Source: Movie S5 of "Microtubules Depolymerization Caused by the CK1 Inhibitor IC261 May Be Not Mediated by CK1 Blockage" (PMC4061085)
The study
The authors examine how IC261, a small molecule used as an inhibitor of the kinases CK1δ/ε, affects cultured mammalian cells, including their microtubules, internal membranes, cell cycle and survival, and compare it with drugs known to act on microtubules.

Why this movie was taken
It is the addition-and-washout experiment. CV-1 cells (African green monkey kidney) stably expressing EYFP-tubulin, which labels tubulin and microtubules, are filmed live by time-resolved fluorescence microscopy in a flow-through chamber at 37 °C. The movie follows the spindle apparatus of a representative cell. IC261 (3.2 µM) is added at 0 min and removed by changing the medium at 10 min. There is one panel, apparently in inverted grey (stronger signal looks darker). The printed clock starts at -29.7 min; the last frame reads "261 min after IC261 release". It is unsure whether that number counts from drug addition or from removal. Frame interval and scale are not given for this movie.

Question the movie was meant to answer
What happens to the labelled microtubules and to the cell before, during and after a short exposure to IC261, and when?

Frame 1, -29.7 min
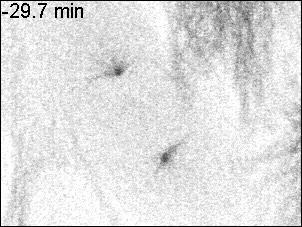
The cell seems to be assembling its division machinery: EYFP-tubulin concentrates at two well-separated foci, most simply the centrosomes, each sprouting a small, lopsided aster of microtubules. No dense fusiform spindle lies between them, but diffuse tubulin there is already about as concentrated as in the rest of the cytoplasm. An intact nucleus excludes tubulin and shows as a pale hole, as in an untreated CV-1 cell of a companion movie, so the envelope has probably just broken down or become leaky and this is very early prometaphase. Cytoplasm above or below a nucleus could hide the hole, so late prophase remains possible, and late anaphase with a faint midzone cannot be excluded without a chromosome label.

Microtubules are polymers of αβ-tubulin that grow and shrink by GTP-driven dynamic instability. In mitosis, centrosomes nucleate them strongly and turnover quickens; motors such as kinesin-5 and dynein help separate the poles, and once the nuclear envelope breaks down, microtubules capture kinetochores and form a bipolar spindle. Unattached kinetochores keep the spindle checkpoint active and delay anaphase. The neighbouring cell holds broad, streaky tubulin arrays, consistent with the longer-lived network of interphase.

IC261 will arrive in about 30 minutes and stay for 10. If it acts only through CK1δ/ε, the polymer need not vanish at once; if it binds tubulin and blocks assembly, the rapidly turning-over spindle should shrink within minutes. Washout then tests whether the polymer, bipolarity and division recover. For now the cell is untreated, giving the baseline.

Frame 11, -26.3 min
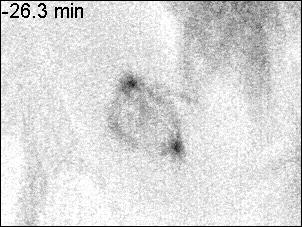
The cell is now very probably in prometaphase, with its two centrosomal asters joining into a bipolar spindle. Both asters first become rounder and denser. From about -28.3 min faint EYFP-tubulin strands appear between them and the signal there climbs steadily above that of the cytoplasm, so microtubules are growing through what was the nuclear region and its envelope has probably been open since at least -28 min. By -26.3 min curved bundles outline an oval that is probably this former nuclear region, with a weaker signal inside. The poles draw together by about a fifth, nearly all of it after -28 min. This makes late anaphase, left open earlier, unlikely, since those poles would stay apart or separate.

Before breakdown the nucleus excludes microtubules; afterwards they can invade and capture kinetochores. The inward movement probably reflects lost nuclear-envelope anchorage plus pulling by kinetochore fibres and minus-end-directed motors such as dynein and kinesin-14, against outward-pushing kinesin-5. Neither chromosomes nor motors are labelled. The neighbour's network blurs, so a focus shift may sharpen the arcs, but it would hardly explain this sequence.

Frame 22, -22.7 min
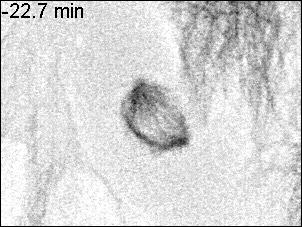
The cell is turning its two linked asters into a dense bipolar spindle, which fits prometaphase. EYFP-tubulin spreads from the two polar foci into thick curved bundles. These form a nearly closed cage by about -24 min, while fibres fan inward from one pole and fine strands later cross the interior. The poles approach quickly until about -25 min, by roughly 12%, then hold nearly constant spacing, so inward and outward forces have probably come close to balance.

Polymer probably accumulates through centrosomal nucleation, augmin/γ-tubulin branching and chromosome-linked RanGTP, while kinetochore attachment stabilises some fibres. None of these is labelled. The paler interior may be space occupied by chromosomes, but alignment cannot be judged. A faint strand outside the cage is lost early, perhaps by depolymerisation or incorporation.

The neighbour's network also sharpens, so better focus exaggerates the gain, but the changed architecture is real. Before IC261, this cell can clearly build a spindle.

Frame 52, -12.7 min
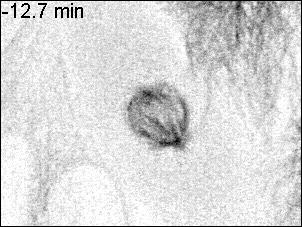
The cell is still in prometaphase or metaphase, and its spindle changes from a hollow cage into one with discrete internal fibres. From about -17.7 min, thick EYFP-tubulin bundles fan inward from one pole and fade near the middle, as maturing kinetochore fibres would. They probably form as kinetochores capture microtubules and crosslinkers bundle them, but without a chromosome or kinetochore label, bridging fibres remain possible and alignment cannot be judged.

The spindle holds its length until about -17.7 min and then shortens gradually, by roughly a tenth in outline by -12.7 min, while the opposite pole becomes less sharply focused. Its width and its total tubulin signal stay almost constant meanwhile. A spindle tilting out of the focal plane would look shorter without losing width or polymer, so tilting is the simpler explanation, though real shortening by inward-directed forces is possible. Astral microtubules pulled by cortical dynein could cause such turning.

About 15 minutes after probable nuclear-envelope breakdown, neither pole separation nor a midzone suggests anaphase, which is unremarkable for a mammalian cell. IC261 has not yet been added, so this remodelling is baseline behaviour.

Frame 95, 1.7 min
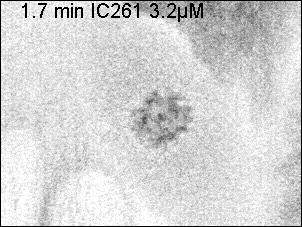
IC261 begins to dissolve the spindle about a minute after it arrives. The spindle's EYFP-tubulin signal above the cytoplasm is undiminished until 0.7 min, then falls by about half by 1.7 min. Over the same minute the surrounding cytoplasm becomes about a quarter stronger, and the spindle's outline draws in by about a tenth, leaving patchy remnants. That fits depolymerisation releasing EYFP-tubulin subunits: spindle microtubules turn over quickly, so blocking assembly could deplete them within a minute or two, and persistent clumps might be more stable kinetochore fibres. Focus drift explains the loss poorly, because the neighbour's filaments had blurred minutes earlier without dimming this spindle and hardly change across the loss. A direct action on tubulin is plausible but not yet established.

The reorganisation before this is not the drug's doing. The long axis goes on shortening until it matches the width by about -2 min, while width and total tubulin signal change little. Bundles still converge on one pole until about -4.7 min, and by -0.7 min the spindle is a disc of short, coarse tufts with no clear bipolar axis. This supports the earlier idea of tilting, with the spindle probably now seen nearly end-on, although real pre-drug disorganisation cannot be excluded.

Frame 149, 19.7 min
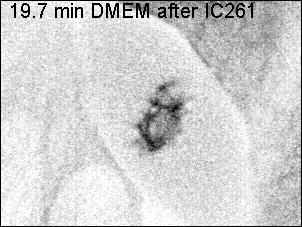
The cell loses almost all its spindle polymer while IC261 is present, then regrows it within minutes of washout, but not as an orderly bipolar spindle. Loss is steep at first and then slow: the spindle's signal above cytoplasm levels off near 15% of its pre-drug value by about 8 min, leaving faint short fragments in about three groups at 10.7 min, while diffuse EYFP-tubulin in the cytoplasm is stronger. Polymer starts to rise again at about 12 min, first on those surviving fragments, and is half restored by about 13.5 min as several separate clumps. The cytoplasm pales by 16 min, as expected if freed subunits re-enter polymer. Neither focus drift nor bleaching explains a loss that reverses so fast. In a companion cell left in the same dose the spindle stays depleted for 30 minutes, so removal of the drug, not adaptation, probably lets polymer return. This strengthens the case for reversible block of tubulin assembly, although kinase effects are not excluded.

From 16.7 to 19.7 min the clumps join into a large loop with a smaller one attached, and no two clear opposed poles are visible. After other microtubule drugs are washed out, polymer regrows at kinetochores and chromatin as well as centrosomes (PMC9323100), and motors then gather it. Remnant kinetochore fibres or kinetochores probably seed the extra foci here, though fragmented poles could look similar. Nothing indicates anaphase; an active spindle checkpoint would fit.

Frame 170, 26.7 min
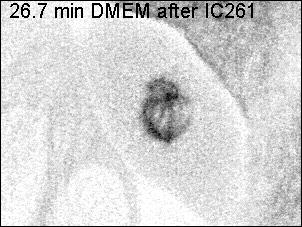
The cell is gathering its scattered, regrown microtubules into a more focused spindle, about 15 minutes after IC261 was removed. Until about 23 min EYFP-tubulin remains in coarse clumps. Between 23 and 25.7 min the ragged fragments merge, and two dense foci come to dominate, joined by curved bundles. By 26.7 min fine fibres run between them inside a rounded cage much like the one before treatment, so the assembly machinery evidently still works. The axis between the foci also turns by some 20°, perhaps through astral pulling or tilting.

Recovery is incomplete: a smaller lobe of polymer persists beyond one focus, as a rounded cap. It could be a third pole's share of a multipolar spindle, or microtubules around chromosomes outside the main axis; neither poles nor chromosomes are labelled. Dynein/NuMA and kinesin-14 probably drive the clustering, as in recovery from other microtubule drugs. The foci keep similar spacing, so nothing indicates anaphase.

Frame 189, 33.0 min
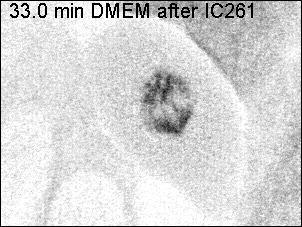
The cell takes the extra cap of polymer into the main spindle, but the resulting structure is still not a sharply focused bipole. Between 26.7 and 28.7 min the dense focus beneath the cap shifts outward into it, and by 29.7 min both form one rounded cage, with short fibres projecting from that end, probably astral microtubules. Motor-driven sliding and clustering could produce this merger. It makes a lasting separate third pole less likely, though poles hidden above or below the focal plane remain possible.

From 31 to 33 min that end breaks up into several coarse, roughly parallel EYFP-tubulin bundles without one convergence point, while the opposite end thickens into an angular crescent. The bundles resemble kinetochore fibres, but their spread could mean a splayed pole or a tilted spindle. The paler zone between the halves might hold chromosomes. Overall length barely changes, so this is probably continued prometaphase-like correction rather than anaphase.

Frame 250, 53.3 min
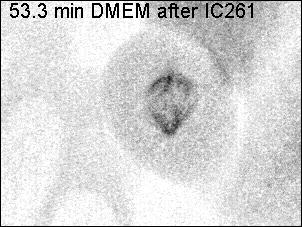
The cell refocuses its splayed spindle into a recognisable bipole and holds it without entering anaphase. The loose EYFP-tubulin bundles at the ragged end gather into one dense focus by about 39.7 min, with short, probably astral fibres beyond it. The opposite crescent tapers gradually, and by 46.7 min bundles converge on two opposed poles. Dynein/NuMA and kinesin-14 probably focus the minus ends. By 53.3 min one pole stays sharp while the other is a broad cap around a small focus, so it may be tilted or incompletely focused.

The spindle's overall length barely changes and no midzone appears. About 80 minutes after probable nuclear-envelope breakdown, this suggests a prolonged mitosis; unattached kinetochores holding the checkpoint on would explain it, but chromosomes are unlabelled.

The cell body also becomes rounder and more compact, mainly between about 40 and 50 min, when its diameter falls by roughly a tenth, and its cytoplasmic tubulin stands out more. Increased cortical tension and a thicker cell could explain both. The spindle's signal above that cytoplasm falls by about a third. Bleaching, defocus and the stronger cytoplasm could account for this, since a companion spindle exposed only to solvent faded about as much in 30 minutes, so it is not evidence of lost polymer.

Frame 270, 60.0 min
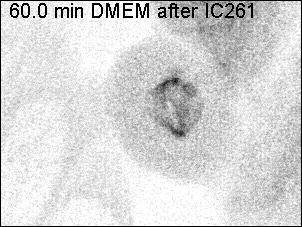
The cell keeps its recovered bipolar spindle under tension-like balance but still does not enter anaphase, about 50 minutes after washout and some 86 minutes after probable nuclear-envelope breakdown. Pole spacing is essentially unchanged and no midzone forms, so outward and inward forces on the poles evidently still match. This strengthens the case for a prolonged mitosis, most simply because a few kinetochores remain unattached or wrongly attached and keep the checkpoint on.

The two poles stay unequal. One remains a tight point where EYFP-tubulin bundles converge in a V, while the other is still a broad, lopsided cap with short, probably astral fibres outside it. From about 54 to 56 min a bundle from the sharp pole becomes distinct inside the cage and largely persists, as a kinetochore or bridging fibre would. The pole axis turns only by about 5°, and the spindle shifts slightly while one cell margin draws in, which fits continued slow rounding.

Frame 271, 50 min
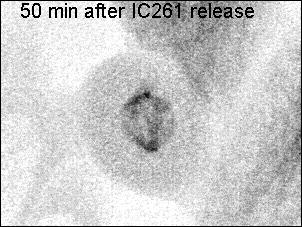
The cell is still holding its bipolar spindle without entering anaphase, and little biological time has probably passed. The clock now counts from IC261 release. With removal at 10 min, "50 min after release" is about the same moment as the earlier 60.0 min, so the final 261 min label most likely counts from washout too.

The target cell and its neighbours are displaced together, which points to a moved field or a new recording rather than cell migration. Pole spacing and axis are essentially unchanged, there is no midzone, and the EYFP-tubulin bundle running inward from the tighter pole persists. That stability fits a steady state in which microtubules turn over while motor forces balance, with the spindle checkpoint probably still unsatisfied.

The broader pole shows a slightly more compact focus, still with a one-sided arm of polymer. A small focus change could explain this, so it is not firm evidence of further pole repair.

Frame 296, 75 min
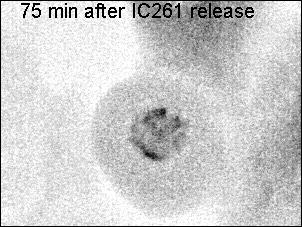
The cell stays in mitosis, and its spindle becomes less bipolar instead of entering anaphase. The broad pole first opens into an arc of coarse EYFP-tubulin clumps, and by 71-75 min the arc has resolved into two main clusters. The opposite pole stays a tight point until about 67 min, then spreads into a short bar along the spindle edge. The inward bundle noted earlier is lost by about 58 min. Pole spacing falls by roughly 15%, mostly late, while the spindle widens into a near-circle.

This weakens the earlier idea of a stable steady state. Probably pole cohesion is failing, as happens in other cells held long in mitosis when kinetochore and motor forces pull on poorly anchored minus ends. Tilting could also shorten and round the outline, but explains the split less easily. An extra pole is possible; centrosomes are unlabelled.

About 110 minutes have passed since probable nuclear-envelope breakdown, so a checkpoint delay remains likely. The cell also rounds further and its margin retracts from the neighbour.

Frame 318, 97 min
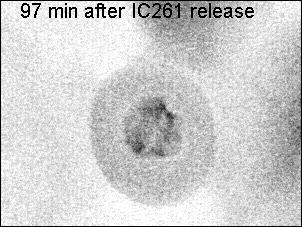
The cell stays in mitosis with its poles still unsettled: as one split end closes up, the other comes apart. The two EYFP-tubulin clusters at the broad pole are clearly separated by a notch at about 86-90 min, then draw together and form a nearly continuous ridge by 97 min. At the opposite end the bar of polymer shortens into one focus by about 86 min, but a second, weaker focus is visible beside it from 93 min and the pair is well separated by 97 min.

So the loss of pole cohesion suggested earlier is not a one-way collapse. Dynein/NuMA and kinesin-14 clustering probably competes with pulling on poorly anchored minus ends, although a multipolar spindle turning through the focal plane could look similar.

The cell finishes rounding, with a smooth margin all round, as mitotic cortical tension would produce. About 135 minutes after probable nuclear-envelope breakdown, there is no anaphase elongation, midzone or furrow, so a checkpoint delay remains likely.

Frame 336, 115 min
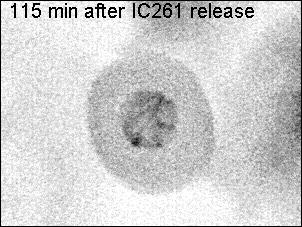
The cell remains in mitosis and loses more of its bipolar order, now with several microtubule clusters around a nearly circular spindle. The ridge that had just closed at the formerly broad pole does not last: by 103 min it resolves into small foci, and by 106-112 min its EYFP-tubulin is spread along an uneven arc of clumps. The opposite main focus persists and is the densest by 115 min, while its weaker neighbour remains separate. Another clump along the side between the two ends is distinct at 109-112 min.

The spindle's diameter hardly changes, so polymer is mainly being rearranged rather than lost. Probably the minus ends are clustered only locally, without the cohesion to hold two poles. A multipolar spindle is now more plausible, but tilt and unlabelled centrosomes leave this open.

About 150 minutes after probable nuclear-envelope breakdown, the cell is still round, with no elongation, midzone or furrow. An unsatisfied checkpoint remains the simplest explanation, and the disorder persists long after washout.

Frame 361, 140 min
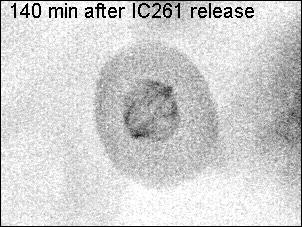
The cell partly restores a two-poled spindle but stays in mitosis. At 119-123 min the spindle is still multifocal, with two distinct EYFP-tubulin foci at one end and a divided cluster at the other. By 128 min one focus dominates each end; the weaker neighbour of the long-lived focus has faded to a faint extension, and the opposite cluster then tightens through 132-136 min. Curved bundles now follow both sides between the poles, though those sides remain coarse and uneven.

Minus-end clustering by dynein/NuMA and kinesin-14 has probably regained the upper hand, so the disorder of the last note was not a one-way slide into multipolarity. The weaker focus may have merged, or just turned out of the focal plane.

Pole spacing is nearly unchanged and the cell stays rounded, with no midzone or furrow. About 175 minutes after probable nuclear-envelope breakdown, bipolarity alone evidently has not triggered anaphase; remaining attachment errors sustaining the checkpoint would explain this, but chromosomes are unlabelled.

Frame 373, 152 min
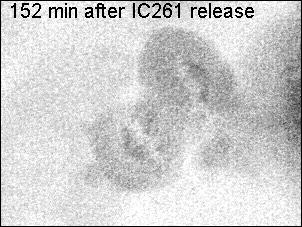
The cell finally enters anaphase and begins to cleave, roughly three hours after probable nuclear-envelope breakdown, so the long delay is reversible. Until about 144 min the spindle remains near its former size. From 145 min the poles move apart, and by 152 min their spacing has about doubled. Known drivers are APC/C-Cdc20 destroying securin and cyclin B, with antiparallel sliding and cortical dynein pulling the poles apart. This suggests the checkpoint was satisfied; slippage is possible but usually gives poorer segregation.

Tubulin-poor bands now lie just inside the polar EYFP-tubulin, probably separating chromosomes, with diffuse tubulin between them. Indentations begin by about 150 min and deepen quickly, as an actomyosin furrow would.

The cell surface is unsettled too. From about 148 min short-lived bulges push out near one pole and change place within a minute or two, as blebs do. In other human cells the polar cortex loses actomyosin in anaphase (PMC8490981), and such softening could let them form. By 151-152 min a smaller, fainter third lobe also lies off one side. It is probably a larger bleb or retracting cytoplasm. A tripolar division is unlikely: the extra tubulin clump on that side moves off with the nearer pole, and only two polar arrays separate. Equal chromosome sharing cannot be judged.

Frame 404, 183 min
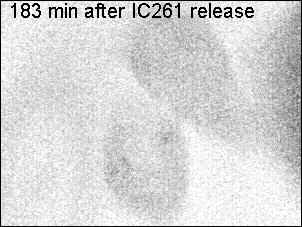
The cell completes furrow ingression and splits into two daughters, which then start returning to interphase. The furrow closes within about five minutes: by 155-156 min only a narrow bridge links them, and by 157 min dense EYFP-tubulin lies on either side of a pale gap. That resembles the two arms of a midbody, where PRC1 and centralspindlin bundle antiparallel midzone microtubules and dense protein packing can mask the centre. The arms become shorter and broader by 162 min; the one in the upper daughter fades by about 173 min, while the other persists as a weakening patch. Bridge microtubules are probably disassembling, although a centrosome moving toward the bridge could explain the lasting patch. Abscission cannot be judged.

Bulges keep appearing and retracting on the lower daughter until about 155 min, and both daughters are smooth by 159 min, so the blebbing was confined to cleavage and is not a sign of dying. The third lobe becomes continuous with the upper daughter as a tapering extension, which fits a bleb or trailing cytoplasm.

Each daughter shows a tubulin-poor interior by 162-168 min, probably a re-forming nucleus. The upper daughter then spreads and its signal evens out; bleaching or defocus may add to the fading. Chromosome sharing remains untested.

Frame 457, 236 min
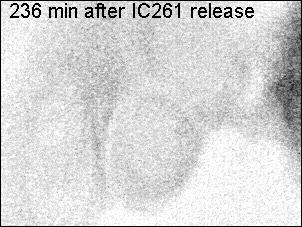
Both daughters continue into an interphase-like state, at different rates, and neither re-forms a spindle or shows obvious blebbing or fragmentation. The upper daughter loses its compact outline between about 192 and 210 min, and its EYFP-tubulin becomes thin and diffuse, as expected when mitotic cortical tension falls and adhesions let a cell flatten. The lower daughter stays a compact oval, with tubulin around a paler interior that is probably its nucleus. Its patch beside the former bridge fades by about 201 min, favouring disassembly of the bridge microtubules, although blur and probable bleaching could hide a centrosome or a thin remnant. Abscission remains unresolved.

At 236 min sharper edges and streaks in the adjoining cell suggest focus has partly returned, yet the daughters still show no clear filament network. The neighbour beyond the upper daughter's extension draws back and becomes more tubulin-dense, mainly from 218 min. Rounding, perhaps before its own mitosis, is possible, but no spindle is visible.

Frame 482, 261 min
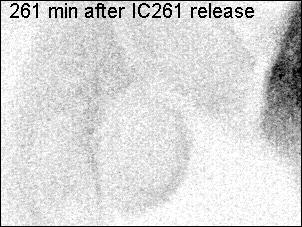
The two daughters remain in an interphase-like state nearly two hours after anaphase began, with no new spindle and no obvious blebbing or fragmentation. The lower daughter keeps its smooth oval outline, with a thin rim of EYFP-tubulin around a broad, paler interior, so it has still not flattened as the upper one has. The upper daughter stays thin and diffuse. The strip of cytoplasm joining it to the dense neighbour weakens from about 248 min and is gone by 257-261 min, probably as an adhesion or protrusion retracts. A pale notch also opens between the daughters, though this does not prove abscission.

The neighbour's margin becomes straighter and its tubulin denser, which fits contraction or rounding, but no spindle is visible. With the daughters' signal so faint, normal microtubule networks cannot be confirmed.

Overall, brief IC261 exposure was followed by rapid, reversible spindle loss, but the cell needed over two hours after washout to divide. Survival to here says nothing about chromosome balance or later fate.

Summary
A mitotic cell builds its spindle from rapidly turning-over microtubules nucleated by centrosomes and other sites, then motors and crosslinkers shape the polymer into two poles. This cell begins with two asters (-29.7 min), has probably opened its nuclear envelope by about -28 min, and forms a bipolar cage by about -23 min. The spindle gradually rounds, probably by tilting, before treatment. Its polymer is undiminished until 0.7 min after IC261 arrives, about half gone by 1.7 min, and down to faint fragments by 10.7 min. After washout it regrows from about 12 min, first on those fragments, becoming clumps, a loop by 19.7 min, two dominant foci by 26.7 min and a recognisable bipole by 46.7 min.

The clock then restarts, most likely from release. Poles lose focus and split between about 60 and 115 min, then two dominate again by 128-140 min. Anaphase starts at about 145 min, with brief surface blebbing from 148 min and furrowing by about 150 min. Two daughters are joined by a narrow bridge at 155-157 min and remain interphase-like, without further obvious blebbing or fragmentation, at 261 min.

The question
The movie answers this partly. It clearly shows rapid, reversible loss of spindle EYFP-tubulin, timed to drug arrival and removal, with cytoplasmic tubulin rising as polymer falls and paling as it returns; bleaching or focus drift cannot do that. In a companion movie a spindle left in the same dose stays depleted for 30 minutes, while one given solvent persists with only slow fading. Later frames show bipole recovery, unstable poles (75-115 min), anaphase (145-152 min) and division.

The speed fits a block of tubulin assembly, and a crystal structure places IC261 in tubulin's colchicine site (PMC7916759), but this movie does not show binding or exclude kinase effects. Mitosis lasts about three hours from probable nuclear-envelope breakdown. The companion solvent-treated cells are followed for only 30 minutes after addition, without reaching anaphase, so that delay cannot be assigned to IC261 rather than imaging stress. One cell without a chromosome label cannot settle chromosome sharing or survival.

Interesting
1. Polymer returns on several surviving fragments rather than as two asters. Remnant kinetochore fibres, kinetochores or chromatin may seed regrowth, although fragmented poles are possible. The pattern is clear; its source is a guess. Washout with centrin, kinetochore and γ-tubulin markers, with or without augmin depletion, would test it.

2. Polymer returns within minutes, yet pole focus fails and recovers for over an hour before anaphase. A lasting defect in pole cohesion or kinetochore attachment might keep the checkpoint active. In cancer cells, passing through a multipolar stage favours merotelic attachments, which the checkpoint does not detect (PMC2719800), so chromosomes could missegregate here despite a two-way division. I am moderately sure of the remodelling, since tilt could mimic some of it, and less sure of the cause. Three-dimensional imaging with NuMA, Mad2 and chromosome labels, low-light untreated controls, and Mps1 inhibition would help.

3. Short-lived bulges and a larger third lobe appear during cleavage, and the lobe becomes continuous with the upper daughter. Only two polar tubulin arrays separate, so a bleb or trailing cytoplasm is likelier than a tripolar division. The lobe's continuity is fairly clear; its origin is uncertain. Membrane, RhoA-activity and chromosome reporters could distinguish these and reveal missegregation.

